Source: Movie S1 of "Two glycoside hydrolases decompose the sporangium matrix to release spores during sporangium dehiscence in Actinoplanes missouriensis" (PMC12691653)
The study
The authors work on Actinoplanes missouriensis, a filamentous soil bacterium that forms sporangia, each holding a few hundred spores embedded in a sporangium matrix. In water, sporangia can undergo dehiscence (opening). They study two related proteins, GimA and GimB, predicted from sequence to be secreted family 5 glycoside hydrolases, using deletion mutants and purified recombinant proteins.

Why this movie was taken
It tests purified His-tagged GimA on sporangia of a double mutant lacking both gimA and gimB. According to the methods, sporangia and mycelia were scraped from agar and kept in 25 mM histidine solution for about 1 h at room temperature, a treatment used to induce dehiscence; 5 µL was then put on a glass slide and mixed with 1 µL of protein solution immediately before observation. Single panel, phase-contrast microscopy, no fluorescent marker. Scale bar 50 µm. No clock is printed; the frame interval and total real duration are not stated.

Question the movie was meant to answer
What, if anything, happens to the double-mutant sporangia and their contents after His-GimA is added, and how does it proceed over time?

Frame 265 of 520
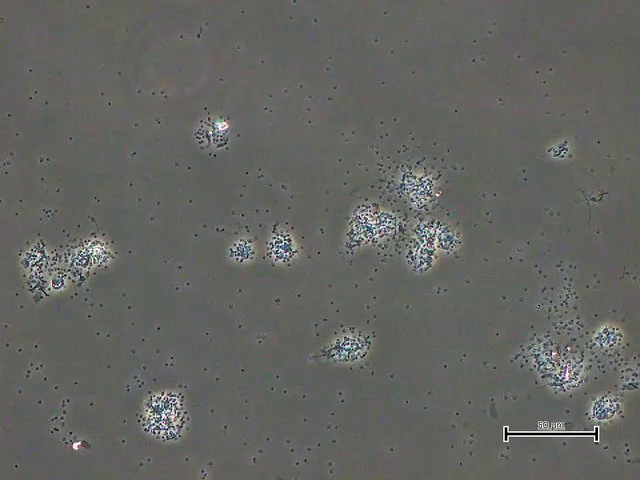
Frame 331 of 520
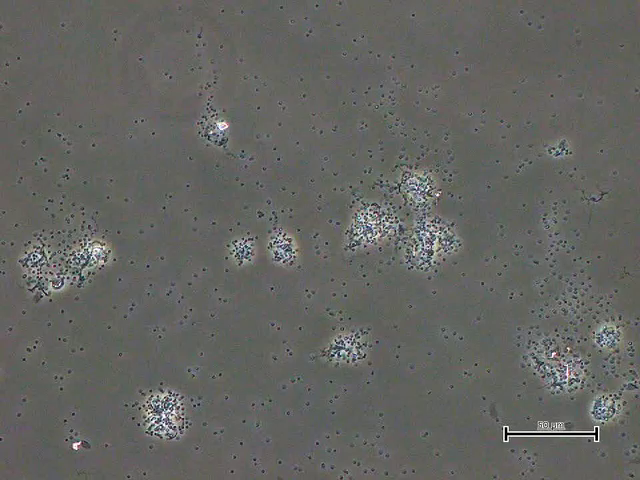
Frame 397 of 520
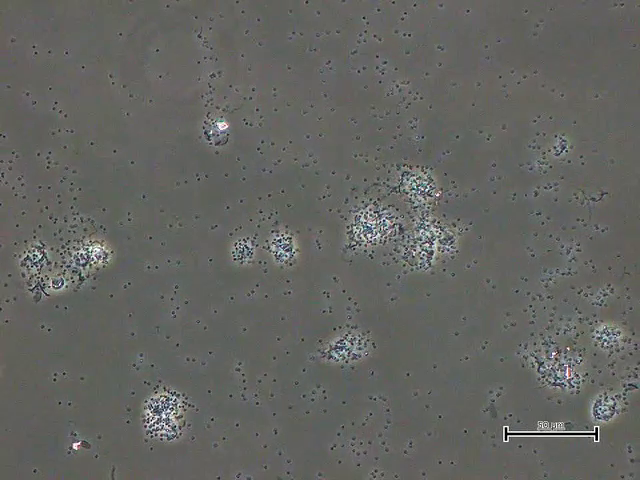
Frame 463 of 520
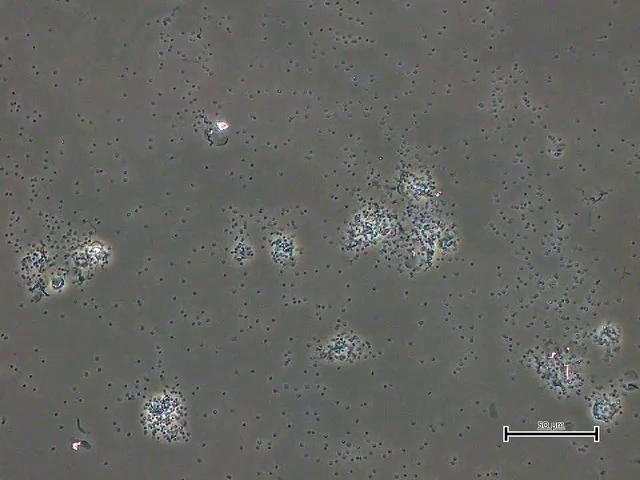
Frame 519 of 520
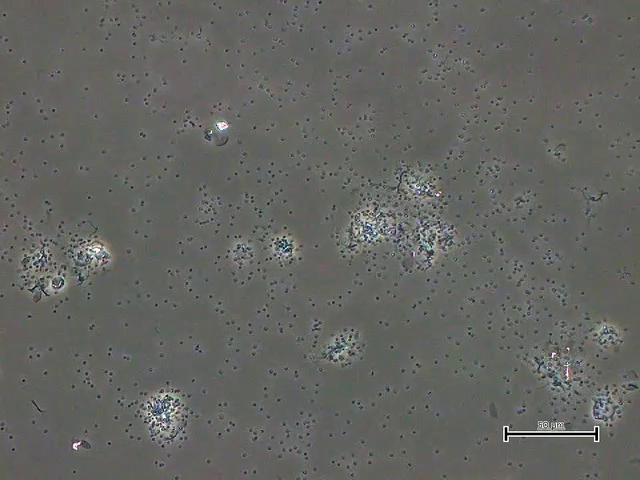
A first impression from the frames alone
Smooth, pale, rounded bodies are left behind when spores leave. Seen: as spores clear, smooth-edged pale bodies persist. The one at the lower edge of the central cluster is roughly 7 µm across and becomes clearer from about frame 430 to 519. The upper-left mass ends as a rounded body beside a bright refractile particle. A similar body in the left cluster is visible early, so these bodies need not be products of the enzyme. Inference: sporangia may contain or retain a component that GimA does not dissolve, such as collapsed envelope, a second matrix polymer, a sporangium base or a gel globule. The background mentions only spores and matrix.

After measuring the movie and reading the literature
Some emptied spore sacs leave thin, rounded remnants
As an added enzyme frees bacterial spores, faint rounded remnants come into view at three of 21 spore-sac positions in this movie; they are most simply the sac's own collapsed outer envelope, but debris was also present and nothing was stained to prove what they are.

Spores of Actinoplanes missouriensis sit in a polysaccharide matrix inside a three-layered envelope. In the double mutant the envelope turns transparent in histidine but spores stay until GimA is added. Does anything rounded remain when they go?

Two limits come first. The paper has no buffer, inactive-enzyme or GimB movie, so dependence on GimA is untestable; and nothing is stained, so identity is inference.

A rounded or dome-shaped body comes into view at 3 of 21 sporangium positions. Two are those the reader named, about 6.5-7 µm by pixel map, 7.5-9 µm by circle fit; the third is a faint dome at the right edge. Their interiors lie only 5-6 grey levels below background where measured, with a dark arc on one side, like a thin curved sheet. Of four sporangia that look nearly empty, two leave such a body, one leaves a thin fold, and one leaves a dark flake that was there from the start.

Were the bodies there before the spores left? A stricter test with flipped-template controls says so for only one of three. The upper-left arc exceeds every null value at frame 181 and stays above the 99th percentile, while spores still cover it. The dome exceeds the null only from frame 341; my earlier right-edge figures came from a neighbouring dark piece. The central body exceeds it only at frame 491, although the eye sees it from about 401. The upper-right fold fails the test. Formation or movement into place during emptying is therefore open for the rest.

The leading explanation is collapsed envelope, about 50%. The authors assume the envelope leaves a skeletal structure, though they also write that it seems decomposed, and a later paper says it disintegrates. Scraped debris is a serious rival, about 28%: flakes are static from frame 1, at least one away from any sporangium. A GimA-resistant component cannot be excluded, about 12%. The paper's TLC looked only at soluble products after centrifugation, so it would have missed an insoluble residue; but the almost transparent interiors, and two of four emptied sporangia without a rounded body, argue against a general resistant core.

Fig 3D and 3F show free spores only, and the methods and legend do not mention residues. Searches found no account of remnants after GimA, but old ultrastructure papers were out of reach. This is a real, modest observation with an ordinary likely cause. Envelope staining of emptied sporangia, with enzyme controls, would decide it.

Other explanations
(a) Debris scraped from agar with the sporangia (agar or humic pieces, crystals, old empty sporangia). For: flakes at frame 1, at least one isolated from sporangia, and the lower-left flake pre-exists; the upper-left body touches a bright crystal. Methods confirm scraping with a spatula. Against: flakes are darker (-14, -26 against -5) and less rounded. About 28%.
(b) GimA-resistant material: second polymer, gel core or sporangium base. For: other polysaccharide clusters are needed for normal sporangia; GimA alone was added; the paper's TLC sampled only soluble, ethanol-precipitated products after centrifugation, so insoluble residue would have been discarded unseen. Against: near-background interiors, only 2 of 4 emptied sporangia have a rounded body. About 12%.
(c) Immature spore-free vesicle or swollen hyphal cell; fits the static left ring best. About 8%.
(d) Bubble or optical artefact. Against: no strong refractile ring, persists for about 100 frames. About 2%.

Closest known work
Nearest: PMC12691653 (source, opened): same sporangia and enzyme, states as an assumption that an envelope skeleton remains. Left as new: only that, in 3 of 21 positions of its own movie, a rounded remnant is visible after or during spore exit.
PMC13390465 (opened, passages): matrix mainly imp polysaccharide, wps-1 and gsf clusters also needed for normal sporangia; possible second component, no post-release residue in the passages read.
PMC13293333 (opened, passages): broken outer envelope by TEM in sspA mutant; not a GimA residue.
PMC13689560 (opened, passages): says the envelope disintegrates at dehiscence, which speaks against a persistent shell.
PMC10733313, PMC11064477 (opened, passages): no remnants found in the passages read.
Older Actinoplanes release and ultrastructure papers did not come up in searches, so absence in print is not established.

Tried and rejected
Objective emptying count: dark-pixel final/peak ratio was 0.56-0.73 for the four sporangia that look empty but 0.62-0.63 for two others that still hold spores, so it does not separate them; 'nearly empty' stays a judgement by eye. Debris count by blob detection recovered the known bodies but also dozens of spore groups and hyphae, so no debris rate is claimed. First right-edge template included a neighbouring dark piece; result withdrawn. Central-body tracking did not establish movement. Stability check on hypha and crystal boxes gave erratic shifts, only the left ring worked, 0.0-0.2 px. First upper-left crop missed the mass.

